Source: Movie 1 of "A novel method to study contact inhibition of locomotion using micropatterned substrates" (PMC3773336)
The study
The authors culture dissociated cranial neural crest cells from Xenopus laevis embryos on fibronectin, either on an open surface (2D) or on printed straight fibronectin lines 22 µm wide (1D), and compare how the cells migrate and respond to contact with each other.

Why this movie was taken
It sets a cell-cell encounter on the open 2D substrate beside one on a 1D fibronectin line. No inhibitor or mutant construct is mentioned for this movie. The paper's labelling is by injected mRNA: membrane-GFP (green, cell outline and protrusions) and nuclear-RFP (red to orange, nucleus). There are four stacked panels: 2D fluorescence; below it a drawing of the same cells (grey bodies, magenta nuclei) with their tracks as blue and green lines; then, under a blue divider, fluorescence on the line ("FN stripe") and its matching drawing with tracks. No clock or scale bar is visible in the frames supplied, and the frame interval is not stated. Many frames are repeats.

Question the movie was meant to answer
How do two neural crest cells move and behave around an encounter on an open surface, compared with on a narrow line?

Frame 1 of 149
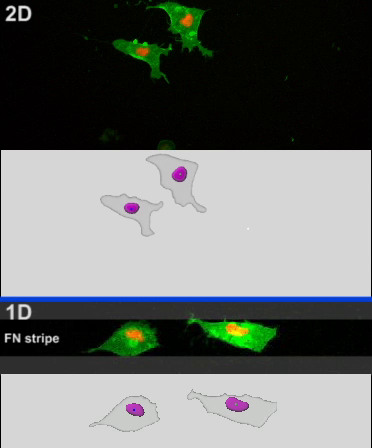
These are cranial neural crest cells from *Xenopus*, migratory cells that in the embryo leave the dorsal neural tube region and populate the face and pharyngeal arches. On fibronectin they grip through integrins. From other work, Rac-driven actin assembly extends the front while RhoA-driven contraction pulls in the rear. When two collide, N-cadherin contact and Wnt/PCP signalling suppress Rac and raise RhoA at the touching edges, so protrusions collapse and the cells repolarise apart: contact inhibition of locomotion. The experiment asks how that response plays out when a cell can turn in any direction, compared with a line that leaves only forward or back.

Both pairs are still separate. On the open surface, membrane-GFP outlines irregular cells with several processes pointing different ways, so neither has one clear front; a short process of the lower cell lies close to its neighbour, with a narrow gap remaining. On the line, the cells span much of the fibronectin width and are stretched along it. The left cell tapers to a thin tail and turns its broad, ruffled edge toward its neighbour, so it is probably heading there. The right cell points a narrow, threaded process back at it, perhaps a trailing tail, but one frame cannot establish direction. Nuclear-RFP marks each nucleus, the reference for later tracks.

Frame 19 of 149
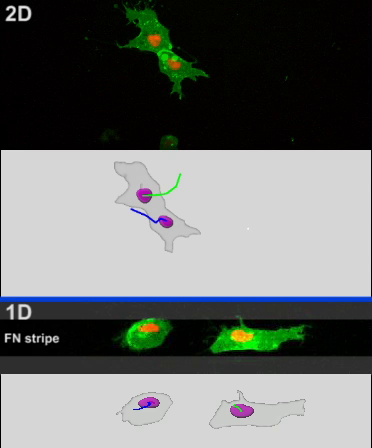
On the open surface the two cells meet early, swing around their new contact, then begin to repolarise away from it. By frame 6 their facing processes already meet; their nuclei keep converging until about frame 14 as the contact broadens into a shared edge, where membrane-GFP brightens, probably because two membranes are stacked side by side. The nuclei also slide past each other, so the cells exchange sides while joined. The pair then elongates: the contact narrows, each cell spreads new protrusions from its free end, and the nuclei move apart again, the upper cell veering sideways and the lower one heading the opposite way. This fits protrusion being suppressed at the contact, probably by low Rac and high RhoA, and restarted on the free side. They have not yet separated.

On the line, no body contact is visible. The left cell pulls in its tail, becomes compact and creeps toward its neighbour. The right cell withdraws its facing process, supporting the tail reading, and later extends along the line away from the left cell. Its nucleus barely moves, so this is mostly a shape change, probably spontaneous polarisation.

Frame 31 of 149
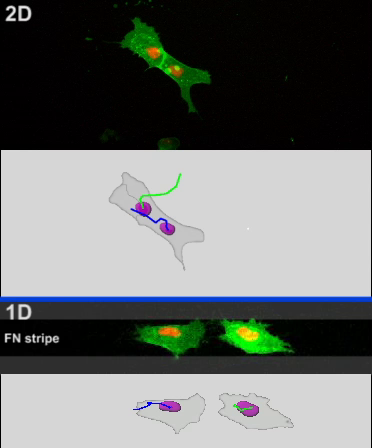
On the open surface the two cells stay coupled, and the lower one now seems to lead. It extends a forked front from its free side, with one arm thinning as it lengthens, while the upper cell's far end draws in and its nucleus turns toward its partner. The nuclei stay about equally far apart as the pair shifts together, so my earlier reading that both were heading apart was premature. Membrane-GFP still marks a straight junction, probably held by N-cadherin and transmitting pull from the lower cell. Rounded GFP-rich bodies beside it may be internalised membrane or blebs.

On the line, the left cell polarises toward its neighbour: it spreads a broad front, its nucleus follows, and its rear tapers. The right cell withdraws its long outward process, so that polarity was transient, then regrows a shorter point there. Its nucleus advances only slightly, so the gap closes mainly through the left cell's advance. Faint fine processes reach into the gap, but no body contact is visible, so this remains the approach phase.

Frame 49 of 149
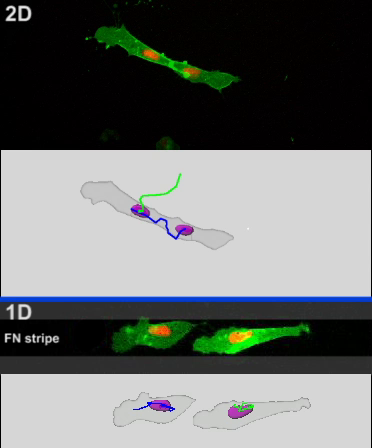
On the open surface, the pair has changed from travelling together to pulling in opposite directions. The lower cell withdraws one arm of its fork and keeps the other as a single front, and its nucleus follows. The upper cell, whose free end had been drawing in, sends out a forked process there that resolves into one broad lobe, while its nucleus stays nearly still. The nuclei move apart and the GFP-rich junction narrows, so adhesion, probably N-cadherin, still holds against opposed traction. The lower cell keeps advancing but its partner no longer follows, and repolarisation away from contact is now clearer.

On the line, the left cell's advance was not sustained: it loses its broad front, rounds up, spreads a lobe at its former rear, and its nucleus backtracks. The right cell compacts, then grows a long outward process plus a blunt lobe toward its neighbour. Their facing ends now lie side by side, about 7 µm apart. The left nucleus had already turned back at about frame 40, when the gap was still 12–16 µm, so spontaneous repolarisation is more likely than a touch, although fine processes too faint to resolve could have met.

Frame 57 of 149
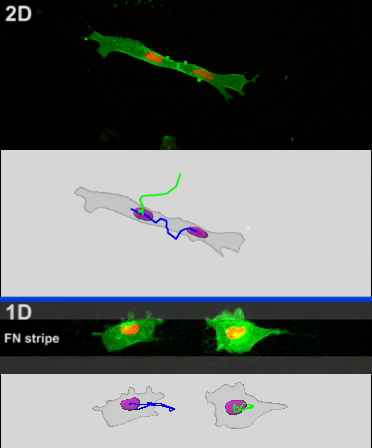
On the line, the two cells now separate, mostly because the left cell's reversal speeds up. It withdraws its facing tip, its nucleus runs back to about where its track began, and it sends a thin process from its former rear. The right cell also pulls back its facing end, but its nucleus barely moves and its long outward process shortens, so it compacts rather than migrating away. The gap opens from about 7 to 26 µm, slightly more than a stripe width. The fastest withdrawal follows the closest approach, as contact-triggered RhoA contraction would predict, but the backtrack had already begun and no touch was resolved, so spontaneous reversal remains at least as likely. Rounded lateral projections overhang the fibronectin edge, probably unattached blebs or ruffles.

On the open surface, the pair stays joined while stretching further. The lower cell splits its front into a fork and its nucleus advances outward; the upper cell's broad lobe thins into two arms and its nucleus drifts slightly toward its partner. Outward traction is therefore unequal, and the narrow junction, probably cadherin-based, still holds.

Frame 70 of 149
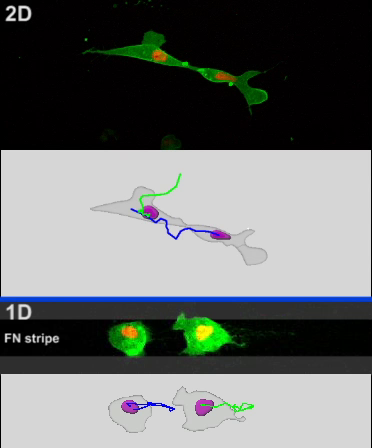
On the line, the right cell reverses polarity and becomes the migrating partner. It withdraws its long outward process, becomes compact with short spikes all round, then spreads a ragged front toward its neighbour. Its nucleus follows, its first sustained advance, and fine threads remain behind, probably retraction fibres still stuck to fibronectin. The left cell rounds up and its nucleus stalls, probably through cortical contraction with little directed protrusion. The gap narrows again but stays open, so the earlier separation was not lasting; this turn back is hard to reconcile with repulsion of the right cell during the near approach.

On the open surface, the junction thins late and quickly into a narrow tether with a GFP-rich spot, probably remaining adhesion under tension. The lower cell pulls hardest: its fork deepens, one arm rounds into a lobe, and its nucleus advances. The upper cell's outer front collapses into a thin taper, then a new lobe emerges sideways near its nucleus, a direction the line largely denies.

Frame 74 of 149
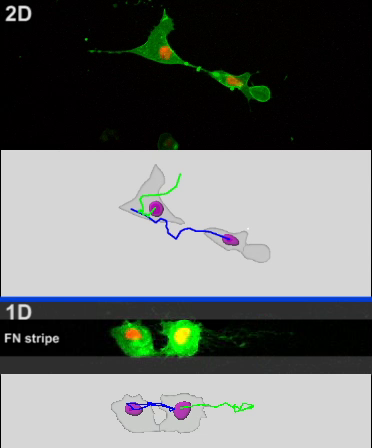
On the line, the two cells make their first clear body contact, mainly because the right cell keeps migrating toward its neighbour. Its nucleus advances far more than the left cell's, and the rear contracts into a blunt edge, leaving a field of probable retraction fibres on fibronectin. The left cell stops rounding and pushes a lobe forward; the two meet along one side of the stripe, leaving a gap beside the bridge. The earlier reversal therefore preceded any resolved collision, and any inhibitory response should start from here.

On the open surface, the cell bodies separate. The junction is drawn out into a beaded membrane-GFP thread, probably a retraction fibre or membrane tether bearing little load. The upper cell collapses its old front into a thin fibre and extends its sideways lobe into a long new front, its nucleus following, so it leaves at an angle to the contact axis. The lower cell moves outward, withdrawing one fork arm while the other becomes a rounded, necked lobe.

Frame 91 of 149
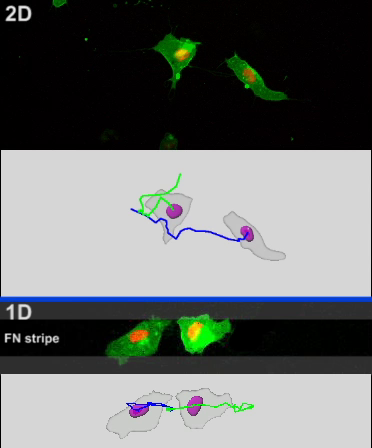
On the line, the collision matures and is followed by classic contact inhibition, mainly in the right cell. The cells first broaden the bridge into a full-width contact, bringing their nuclei closest. While still joined, the right cell sends spiky protrusions from its free side and the left cell extends its outer end. The contact then narrows and parts quickly, and the right cell's nucleus runs back the way it came. The left cell's nucleus stalls and a thin process still points at its partner, so its repolarisation is only partial. Reversal after a resolved contact fits local Rac loss and RhoA contraction, with Rac rebuilding at the free edge.

On the open surface, the tether thins to barely visible threads, but dispersal stops and the nuclei draw slightly closer. The upper cell withdraws its long front, spreads lobes toward its partner's side, and its nucleus turns back, so its angled departure was temporary. The lower cell flattens its rounded lobe into a tapered process and blunts its inner end; its nucleus stops moving outward and shifts sideways, so it has paused without a clear new front. With contact nearly gone, inhibition has probably faded.

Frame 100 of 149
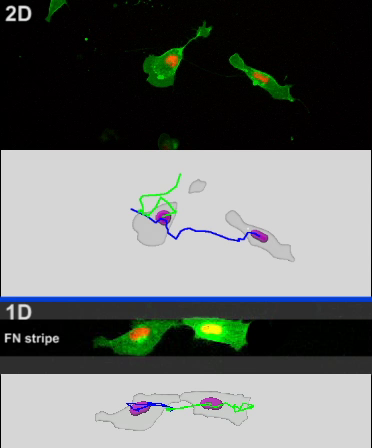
On the open surface, dispersal resumes because both cells polarise away from each other. The upper cell first spreads ragged lobes on opposite sides, then one wins: a broad, smooth lamella on the side away from its partner, probably Rac-driven. Its opposite side collapses into a thin tail with a flared tip, probably still stuck to fibronectin, and its nucleus turns back toward the new front. The lower cell's nucleus moves outward again and elongates along the body axis, while its inner end narrows to a necked knob. With only faint threads left between them, persistent inhibition and spontaneous repolarisation are both possible.

On the line, the right cell keeps retreating, its nucleus leading toward a broadened outer edge. The left cell extends a long outward process, but its nucleus stays put. Late on, narrow facing processes appear to touch again along one stripe edge, so separation is incomplete although the nuclei are farther apart.

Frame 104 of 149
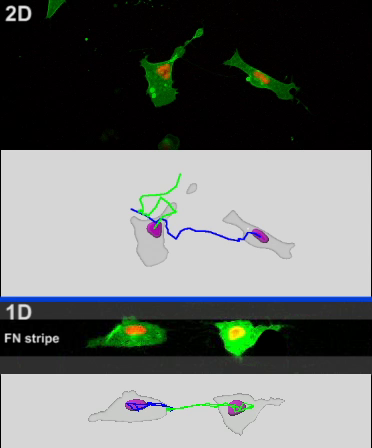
On the line, the two cells now separate completely, again mainly because the right cell retreats. Its nucleus moves well outward, while the left cell's shifts only slightly. The narrow facing processes that had touched along one stripe edge are gone, and the gap is now about 29 µm, more than a stripe width, with only faint threads that are probably retraction fibres. The left cell's facing end becomes blunt and rounded; the right cell compacts and sends a thin process outward along one edge. That process arches around a patch blanked out of the image, so an unshown neighbour or debris may shape it. The renewed touch did not hold the cells, which fits RhoA-driven withdrawal at the facing ends with protrusion outward, although neither activity is measured here.

On the open surface, the upper cell commits to its new front: its lamella lengthens, its nucleus follows, and its tail is drawn into a beaded strand, as expected of rear contraction. It now heads roughly across the line to its partner. The lower cell re-spreads its inner knob into a flared edge and notches its outer end, but its nucleus hardly moves, so it has paused without one clear front.

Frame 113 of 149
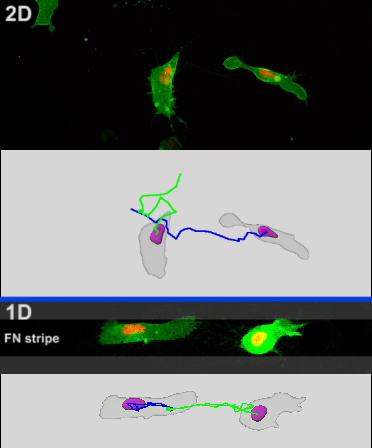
On the line, the right cell keeps migrating away while the left cell turns back into the gap. The right cell rounds its rear, leaves fine threads that are probably retraction fibres, and replaces its thin outward process with a broader, forked front; its nucleus moves well outward. The left cell withdraws its outward tail to a blunt end and grows a long process toward its partner along one stripe edge, so the gap does not widen although the nuclei separate. Its nucleus stays put, so this is repolarisation before migration, probably because inhibition faded once contact was lost.

On the open surface, the upper cell first extends its front into a narrow foot close to a third cell, then withdraws it into a spiky edge with threads reaching that neighbour. This may be contact inhibition with a new partner, though spontaneous collapse is possible. Its tail is reeled in. The lower cell narrows its inner end back to a necked knob and smooths its outer lobe while its nucleus shifts slightly outward, so its pause is probably ending.

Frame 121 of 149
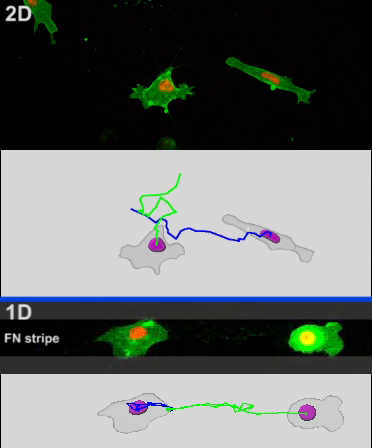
On the line, the right cell becomes a persistent migrator and disperses fast. Its forked front passes through a ragged stage into a broad, two-lobed lamella, its rear stays smooth and rounded, and its nucleus runs straight outward by more than a stripe width. With no contact left, self-sustaining front-rear polarity, probably Rac ahead and RhoA behind, now explains this better than ongoing inhibition. The left cell withdraws its long facing process without touching anyone and spreads across the stripe. Its nucleus edges toward the gap and its outer end tapers, so its turn-back persists only weakly, and the gap widens greatly.

On the open surface, the upper cell's front shortens away from the third cell, its threads largely disappear, and spiky lobes spread to both sides. This strengthens the contact-inhibition reading, although its nucleus still advances, so it has not reversed. The lower cell smooths its inner knob into a straight arm and flares its outer tip; its nucleus moves slightly outward, consistent with its pause ending.

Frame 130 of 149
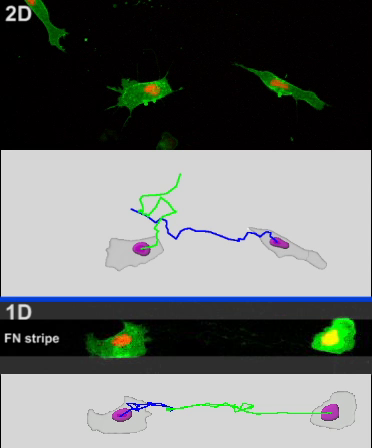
On the line, both cells now migrate away from each other. The left cell gives up its weak turn-back: its tapered outer end broadens into a ragged, two-pointed front, its facing edge stays blunt, and its nucleus runs outward beyond its earlier track. With a gap already several stripe widths wide, spontaneous repolarisation explains this delayed exit better than contact inhibition. The right cell keeps going while its forked front rounds into one lobe and its rear tapers, consistent with persistent polarity.

On the open surface, the upper cell turns sharply, with its nucleus moving roughly at right angles to its previous path. It withdraws its old rear and the lobe facing its first partner, and spreads a spiky front on the opposite side, leaving the third cell beside its flank. The turn takes it off its course toward that neighbour, as contact inhibition would, but the new front points away from its first partner rather than directly away from the third cell. Body contact was never resolved, and this cell has turned repeatedly without a new contact, so a spontaneous turn is also possible. The lower cell ends its pause: its inner end thins into a tail and its nucleus advances slightly outward.

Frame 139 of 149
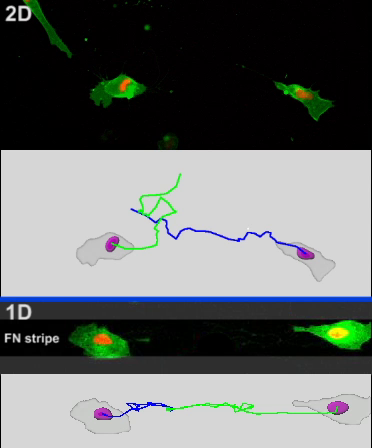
On the line, the left cell keeps moving away, slightly faster, while the right cell's exit slows. The left cell rounds its two-pointed front into a broad lobe and its nucleus keeps running outward. Its facing side thins to a process that leaves a GFP-rich strand behind, probably membrane still stuck to fibronectin. The right cell spreads out of view and its nucleus advances only a little, drifting sideways. Its rear grows a lobe into a narrow process toward the gap; because the tip moves backward, this is new protrusion, not a stretched tail. With its leading edge out of view, the movie cannot tell whether that front has weakened or the cell is only pausing.

On the open surface, both cells polarise apart. The lower cell's nucleus advances strongly, its outer tip fans into a broad front, and its tail shortens, leaving a beaded thread, so its pause is clearly over. The upper cell holds its new heading: its nucleus moves straight ahead, its rear contracts off fine fibres, and its spiky front becomes a compact, ragged lobe.

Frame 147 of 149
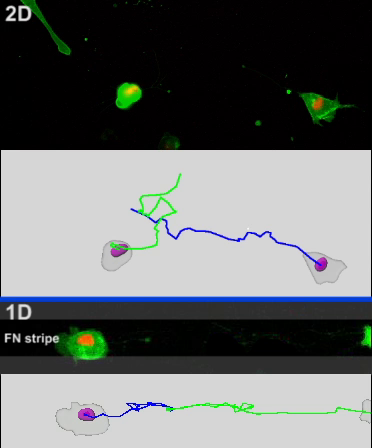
On the line, both cells keep dispersing. The right cell ends its slowdown and withdraws its gap-facing process, probably by rear contraction, leaving fine threads; its nucleus runs outward until only the trailing edge remains in view. The left cell's nucleus also advances outward behind a thin, ragged front, while its facing side becomes smooth and rounded. Far apart, both probably rely on self-sustained polarity.

On the open surface, the upper cell loses its polarity: its front narrows to a small process, then it retracts into a compact body with a bulge, and its nucleus turns back slightly. Its spread area falls by nearly half while membrane-GFP brightens by about half, as expected if the same membrane is packed into a thicker cell. Fine fibres stay behind. Cortical contraction with weakened adhesion is likely; early mitotic rounding or damage is possible, but nuclear-RFP stays confined and no division is visible. The lower cell keeps advancing, reeling in its tail as its outer front forks into spiky protrusions, so the nuclei separate further.

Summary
Cranial neural crest cells crawl by gripping fibronectin, extending a front and contracting the rear. From other work, N-cadherin and PCP signalling at a contact lower Rac and raise RhoA there, so cells repolarise apart (PMC4761371). These activities are not measured here, and only frame numbers are available as times.

On the open surface, the cells touch by frame 6 and swing around their contact (to frame 19), travel coupled (frame 31), then pull in opposite directions (frames 49–70) until the junction becomes a thread and the bodies part (frame 74). The upper cell turns repeatedly, crosses the lower cell's earlier track (frames 100–104) and finally rounds up (frames 143–147). The lower cell pauses, then migrates steadily outward.

On the line, the cells shuffle and reverse before any resolved contact (frames 1–70). They meet at about frame 74, form a broad contact and part by frame 91. A narrow touch near frame 100 is lost by 104. The right cell then runs outward, while the left leaves only from about frame 126.

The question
The movie answers this partly. Both pairs repolarise and disperse after contact, but their paths differ. On open fibronectin, the cells exchange sides around a shared junction (frames 6–19), then leave at angles, with curved, looping tracks (frames 91–147). On the line, neither cell passes the other, and the collision ends in a straight reversal, clearest in the right cell (frames 74–121). The open-surface bodies stay joined through 16 distinct images, the line bodies through only four before first parting. The line forces head-on meetings and so makes the response easier to read, but does not make it symmetrical, because the left cell largely stalls until late. Nor is reversal the only outcome: another movie of this study shows line pairs that repel, adhere or walk past each other. One pair per condition, spontaneous reversals, neighbouring cells, patches blanked out beside the right line cell and no stated frame interval prevent general conclusions about speed, contact duration or frequency.

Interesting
1. The open-surface pair stays joined while its free ends pull apart (frames 31–70), so repolarisation precedes junction release and traction may help break the junction. The order is clear here; the mechanism is not measured. Other neural crest work finds the same order (PMC4552721) and tension across the contact that drives separation (PMC5988567). Traction force microscopy with labelled N-cadherin on matched open and line substrates would test whether confinement speeds release.

2. The line cells come within about 7 µm without resolved contact and then draw apart (frames 49–57), but the left nucleus had already turned back by frame 40. Fine processes may have met before the bodies, or the reversal may be spontaneous, which the timing and the right cell's later return favour. Confidence is low. High-resolution membrane imaging with Rac and RhoA biosensors, compared with solitary cells on lines, would separate these.

3. The upper open-surface cell rounds up after its front shrinks (frames 143–147), losing nearly half its spread area. The rounding is clear but its cause is not: contraction with lost adhesion, mitotic entry or damage all fit. Longer imaging with chromatin, myosin and viability markers would distinguish them.

